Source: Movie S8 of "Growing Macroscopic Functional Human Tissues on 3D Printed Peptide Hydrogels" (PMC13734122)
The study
The authors 3D-print hydrogels from a self-assembling peptide called K2, extruded as filaments, and use them as scaffolds on which to grow tissues from human pluripotent stem cells, including heart and neural tissue.

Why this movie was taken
It is part of testing heart cells on the scaffolds. Cardiomyocytes derived from human pluripotent stem cells were seeded onto a printed, compact plus-shaped hydrogel and imaged live with a calcium indicator (green; Fluo-8 is named for the related figure, and it brightens when calcium rises inside cells). It is a single panel with one colour channel. No separate marker for the hydrogel is described. The frames shown carry no clock, scale bar or labels; frame interval, duration, scale and culture age are not given.

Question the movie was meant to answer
How does the calcium signal of the cardiomyocytes behave over time and across the printed scaffold?

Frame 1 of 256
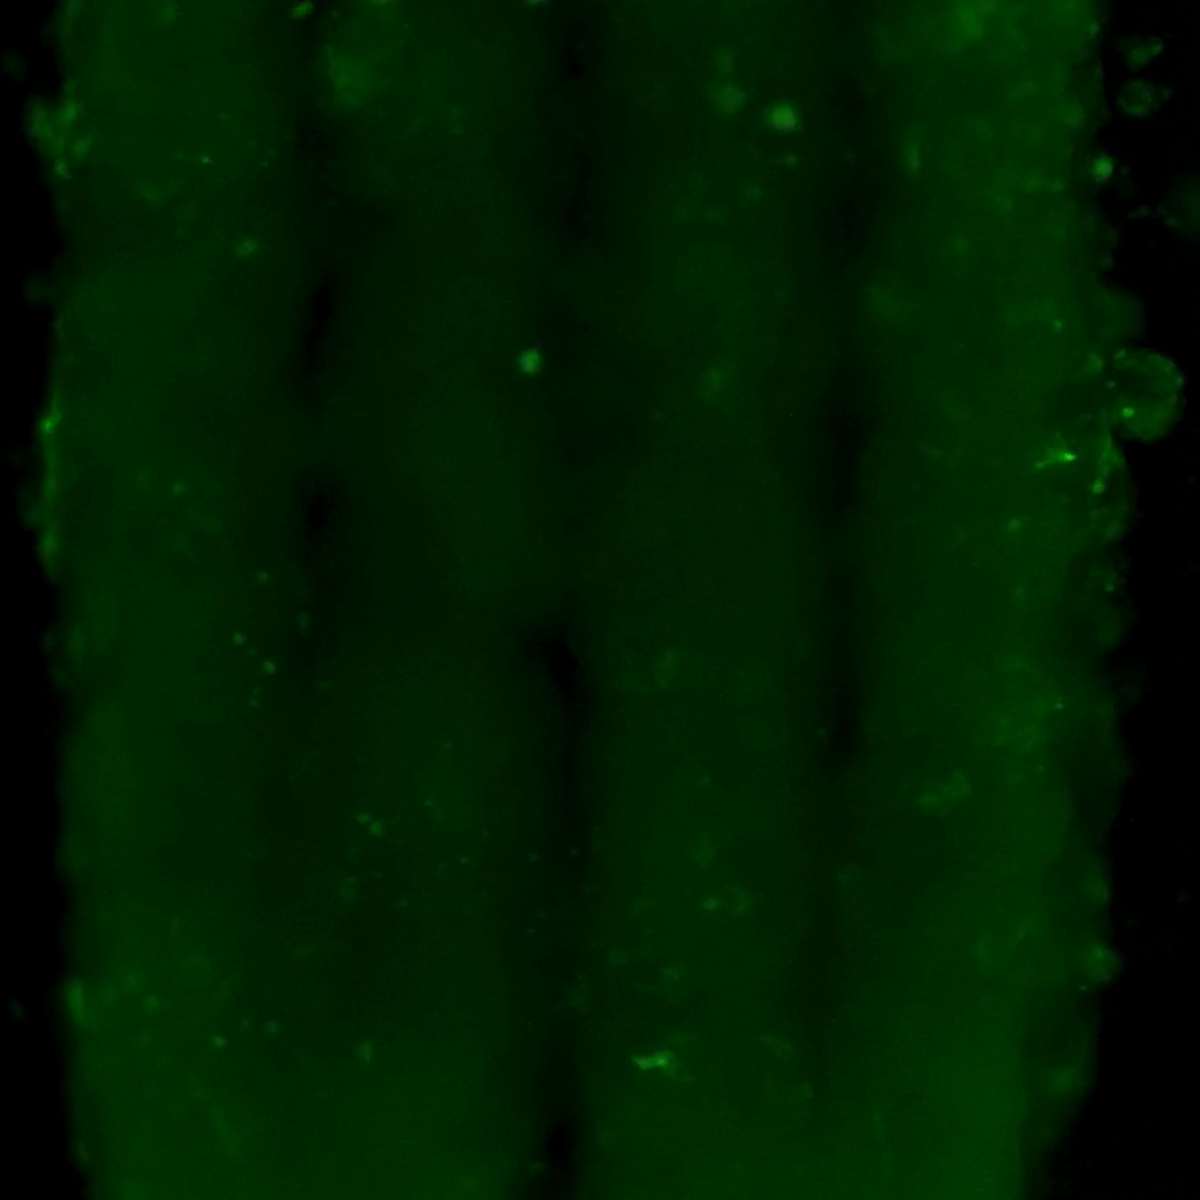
Cardiomyocytes derived from human pluripotent stem cells have been seeded on a scaffold of K2 peptide filaments, and a calcium indicator reports free calcium inside them. In heart muscle generally, an action potential opens L-type calcium channels, the small influx triggers calcium release from the sarcoplasmic reticulum through ryanodine receptors, and the rise drives contraction. SERCA and the sodium-calcium exchanger then clear the calcium. Gap junctions pass excitation between neighbours, so a connected sheet can fire together from a few pacemaking cells. The movie tests whether cells on the print behave as one such tissue or as isolated islands.

Here the scaffold is about four parallel filaments, probably one arm of the plus, fused along most of their length but with narrow dark seams and gaps that could interrupt cell contact. Signal is low and diffuse across the filaments, which fits cells at resting calcium between beats, although one frame cannot prove rest, and dye held in the gel or out-of-focus cells could add to the haze. Scattered bright spots and rounded clumps along the margins are probably individual cells or aggregates with high calcium or heavy dye loading; some may be damaged. Whether the faintly lit regions hold coupled, excitable cells depends on whether they brighten together.

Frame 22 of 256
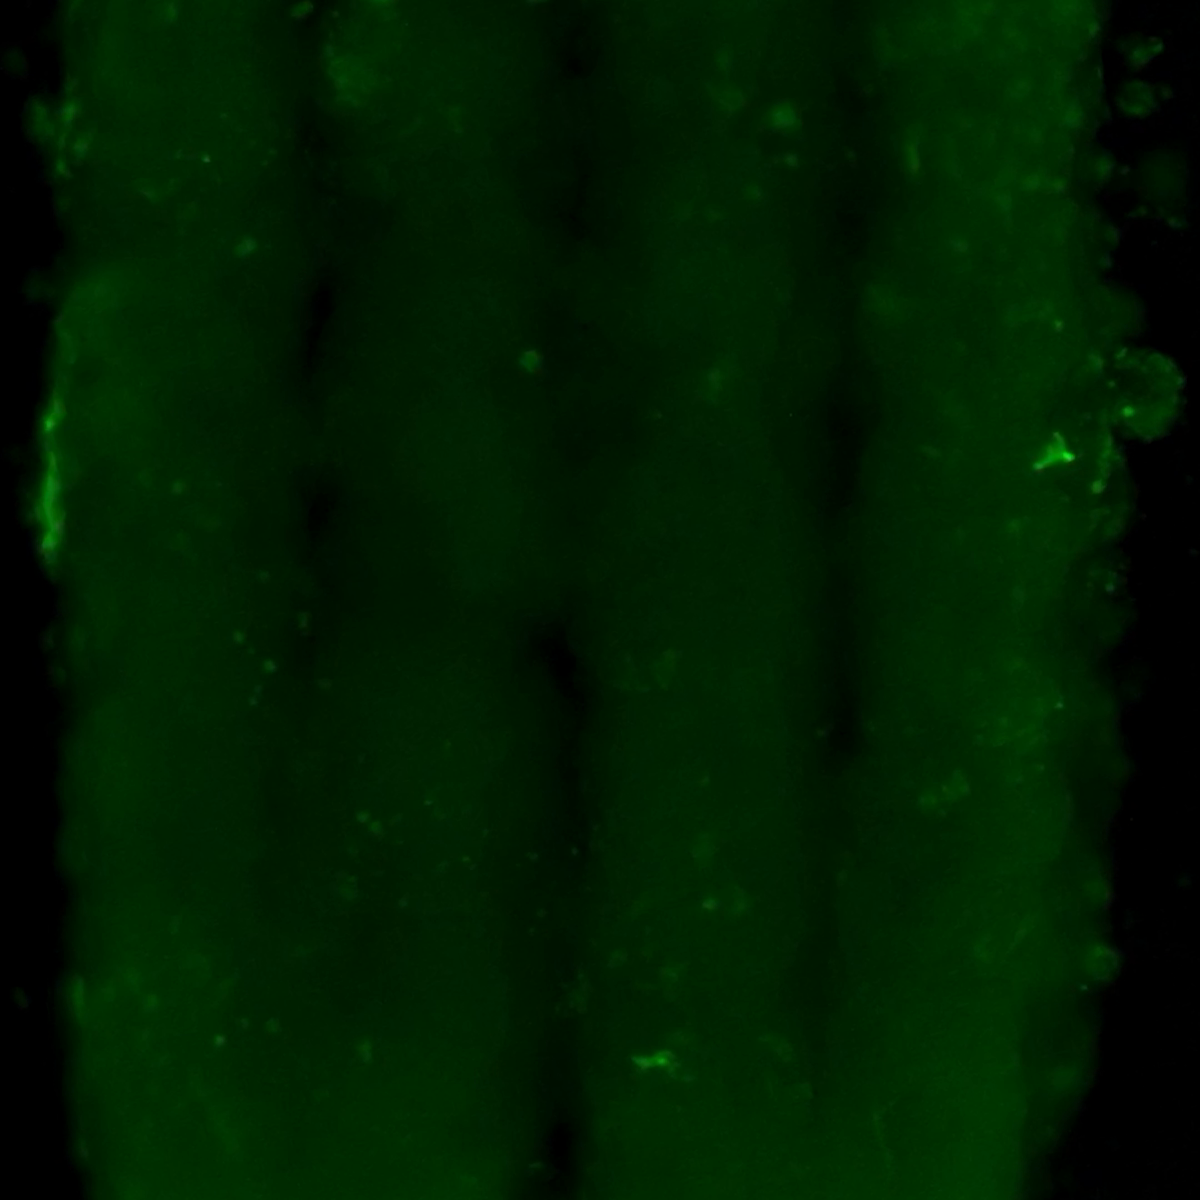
A patch of cells along the outer edge of one outer filament has just raised its calcium together. The strip stayed near its starting level until about frame 19, then brightened sharply by frame 22, along with a diffuse glow in the adjoining filament surface. That steep onset fits the upstroke of a calcium transient in a local, probably gap-junction-coupled group. The other filaments have not followed, so this is either a local event or the first moment of a spreading one.

A small branched cell near the opposite margin behaves differently: its calcium rose by about frame 8 and has stayed high across many frames. This looks less like a beat shared with the strip than a slow, independent elevation, perhaps in a non-myocyte or a calcium-overloaded cell. Several rounded bright cells have meanwhile faded gradually, through calcium recovery, dye loss or bleaching.

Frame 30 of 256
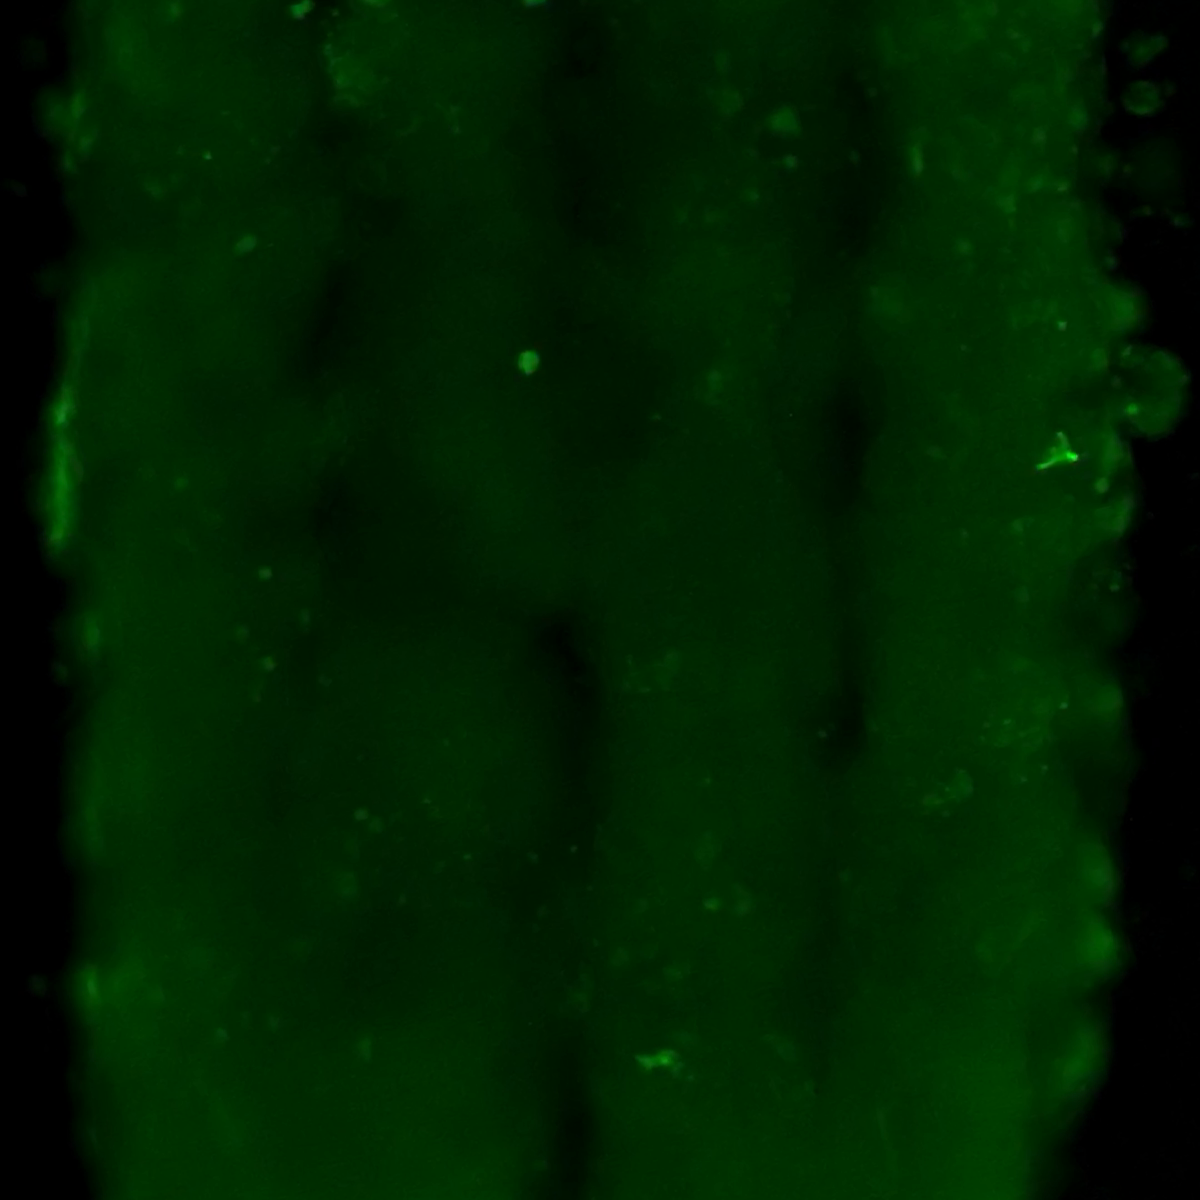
Calcium now rises across the whole print in one beat. From frame 24 the diffuse signal of all four filaments climbs together with the bulges on the opposite margin and small groups along the strip's own margin. By frame 30 the filaments have gained 10 to 11% and the lower opposite margin about half. The strip's upstroke, about seven frames earlier, lit only its adjoining sheet, so glow spilling from the margins is an unlikely source for the inner rise; cells on or beneath the filaments, out of focus, are likelier. The picture renews only about every four frames and every filament rises in the same renewal, so no front can be followed, but fast conduction through a gap-junction-coupled network fits.

The print then contracts. Both margins and the seams between filaments shift the same way, the strip's edge by about 1% of the print's width. Nothing moved while the strip fired alone, and at frame 24 calcium was about half-way up with movement barely begun, as expected when calcium must first bind troponin. Surface cells move less, so the soft gel probably shears. An isolated round cell on an inner filament brightens in the same step.

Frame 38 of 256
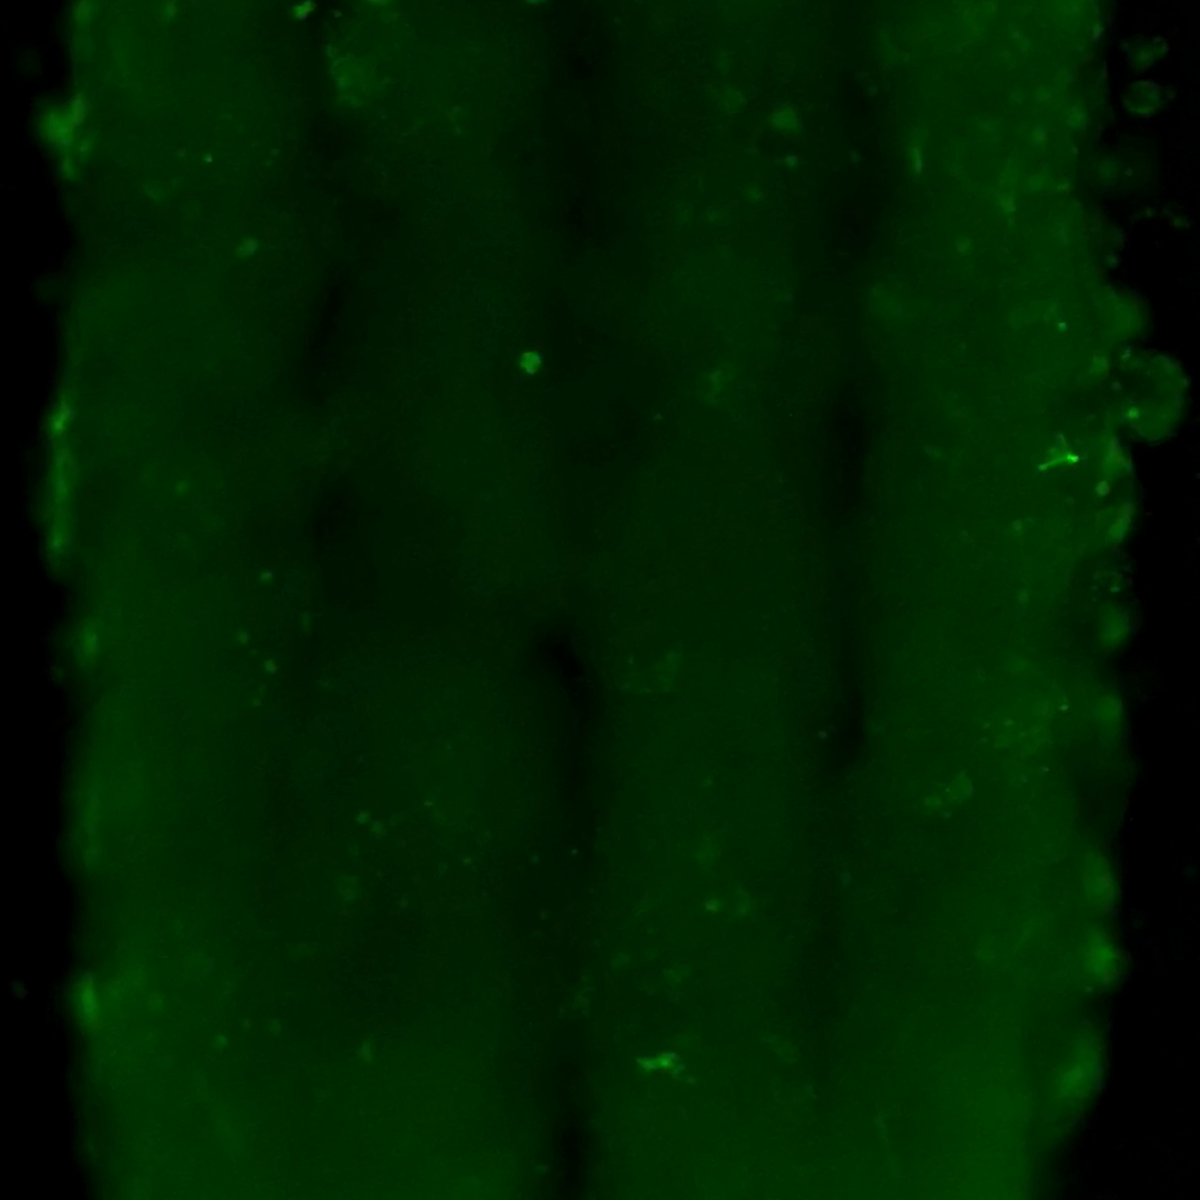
The print-wide beat passes its peak while a further cell group fires on its own. Calcium in the filaments crests around frame 30 and the opposite margin about frame 32; by frame 38 the filaments have lost roughly a third to a half of their gain. The first strip, held high through frame 32, has dimmed too. Removal by SERCA and the sodium-calcium exchanger probably now exceeds release. The strip's edge still keeps most of its inward shift at frame 38, so tension outlasts the calcium peak a little, as expected when calcium must leave troponin before cross-bridges let go. Surface cells on the inner filaments have moved much less than the margins, which again suggests the gel is shearing.

A compact group further along the strip's margin, dim through frame 32, is bright by frame 38, when most of the print is already declining. It lies close to the strip yet fires some 16 frames after it and about eight after the print-wide rise. It may have its own pacemaker, or be reached late through poorly coupled cells; one event cannot tell.

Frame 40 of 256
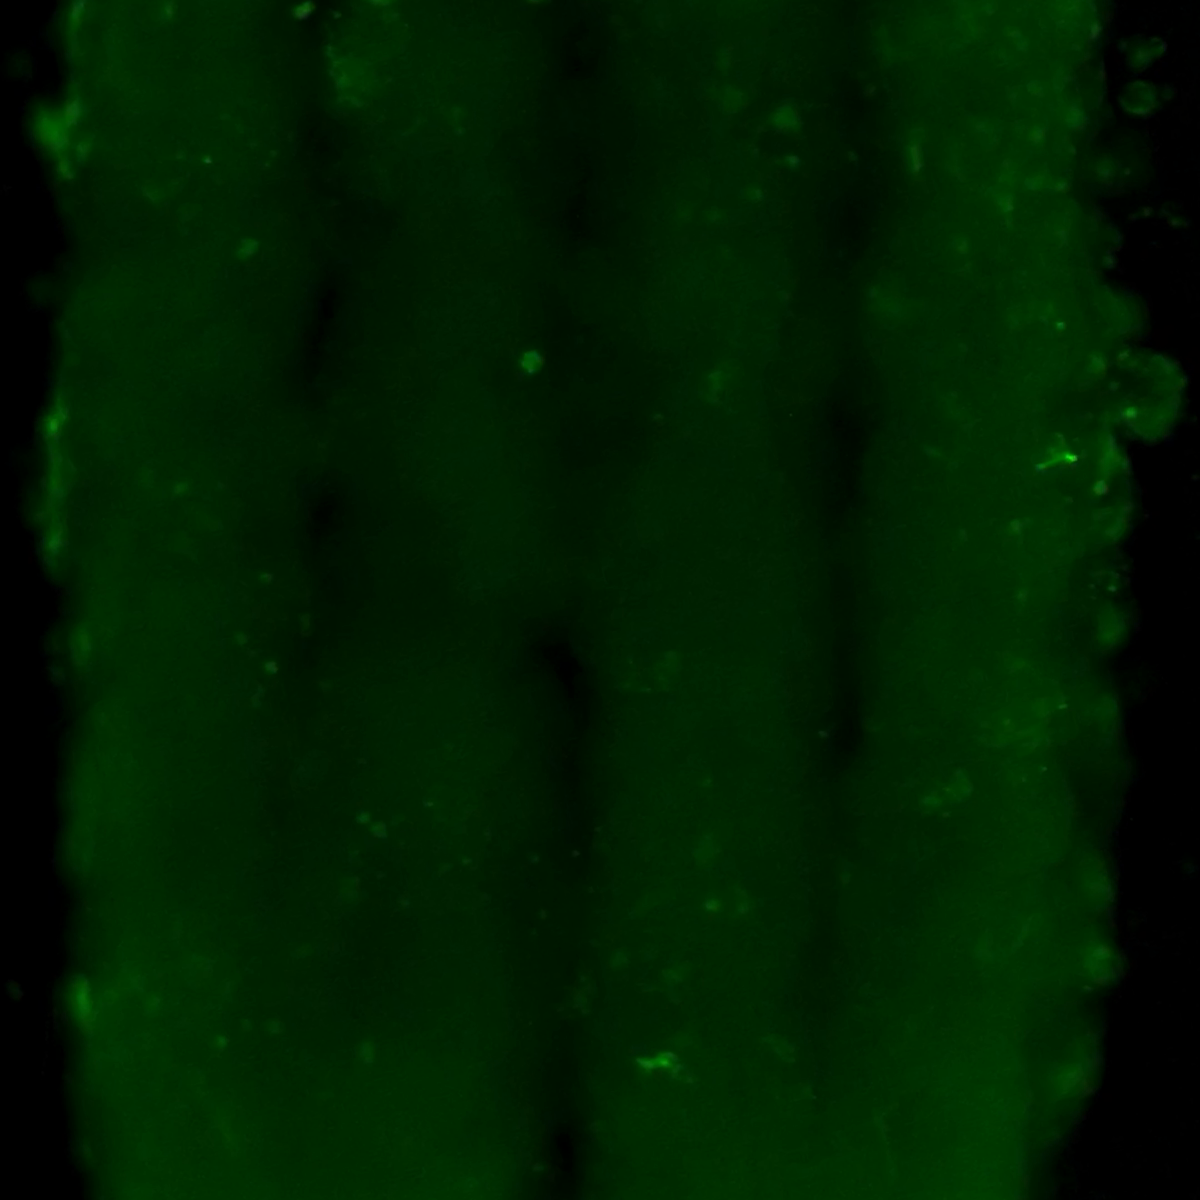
The whole print is relaxing. Between frames 38 and 40 calcium drops on all four filaments and along the opposite margin together, with no front, and only about a quarter to a third of the filaments' gain remains. This shared decay fits reuptake by SERCA plus extrusion by the sodium-calcium exchanger across one coupled network. The first strip is also close to its starting level. The branched cell and the late clump stay bright, which sets both apart from the print-wide beat.

The gel recoils in the same step. The strip's edge moves back outward and the nearest seam follows, each keeping about a third of its shift. The lower opposite margin, which the beat had pushed outward, moves back inward. Both sides therefore return in the same direction, as expected when falling calcium lets troponin block actin-myosin binding and a sheared gel springs back, rather than the two sides pulling at different times.

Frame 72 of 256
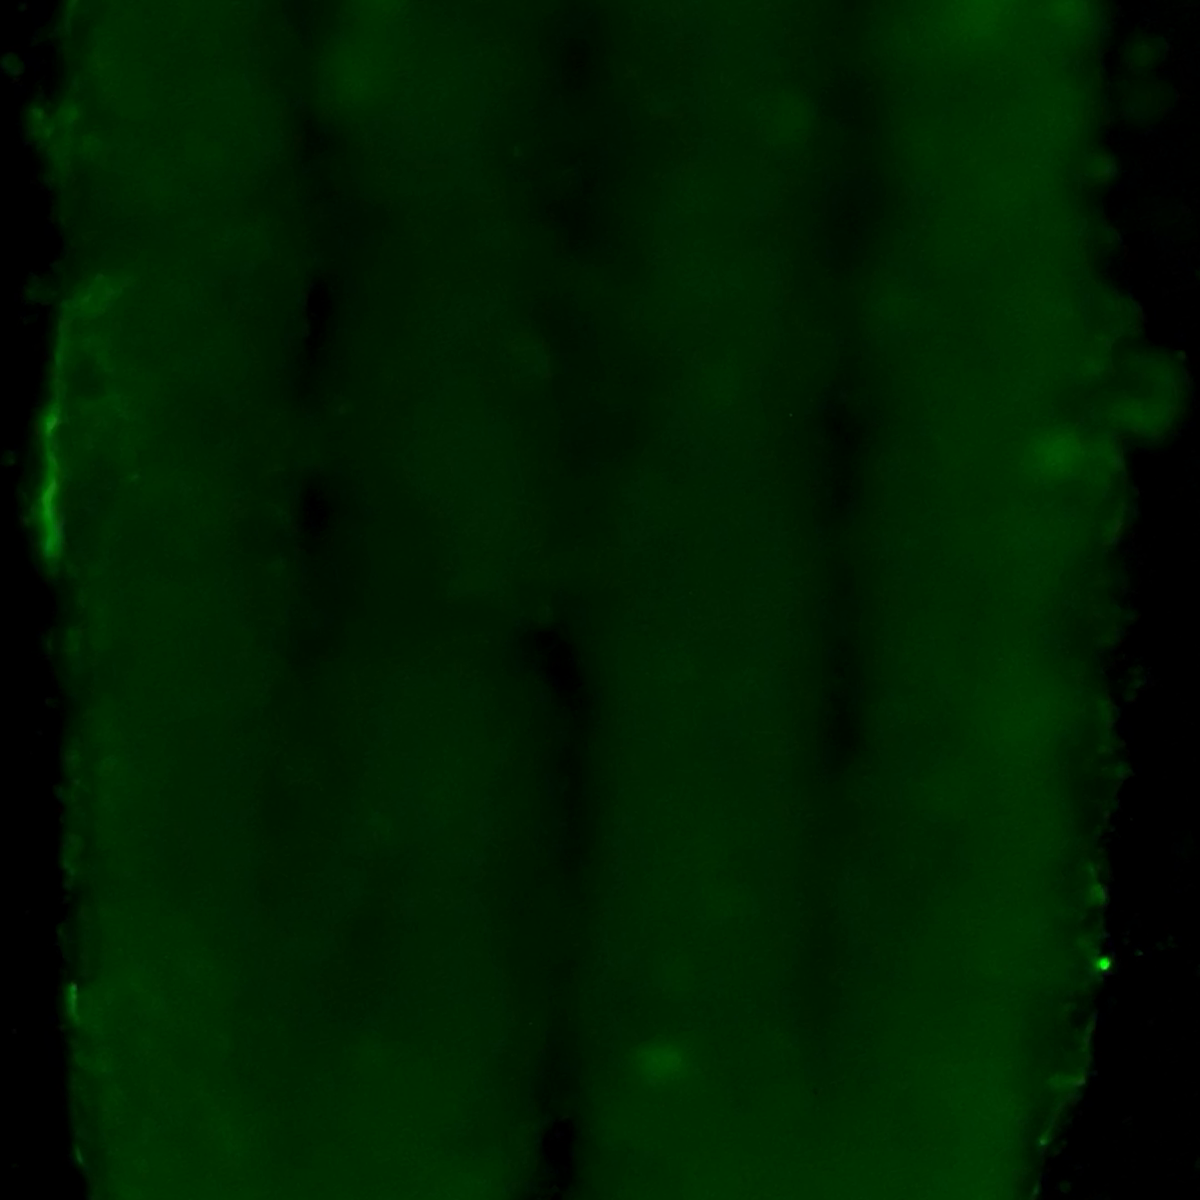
The first strip fires again, and this time alone. Its calcium lay near the starting level from frame 46, rose steeply by frame 69 and is high at 72, about 50 frames after the first rise. The filaments, the opposite margin and the clump stay quiet, and no part of the print moves. The strip is therefore probably excited separately from the print-wide network, by its own pacemaker, although two events cannot establish a rhythm. The active area extends from the edge onto the adjoining filament face, around darker gaps, so the patch is probably a sheet wrapping the filament side; it may be too small to deform the gel.

A round cell on the opposite margin fired in the interval between, bright by about frame 48 and low again by frame 69, in step with neither group. The clump cleared its calcium over the same period.

From about frame 53 the focus moves from the upper surface toward the filament sides, so the blurring of the branched cell and the fading of the isolated round cell need not mean calcium recovery.

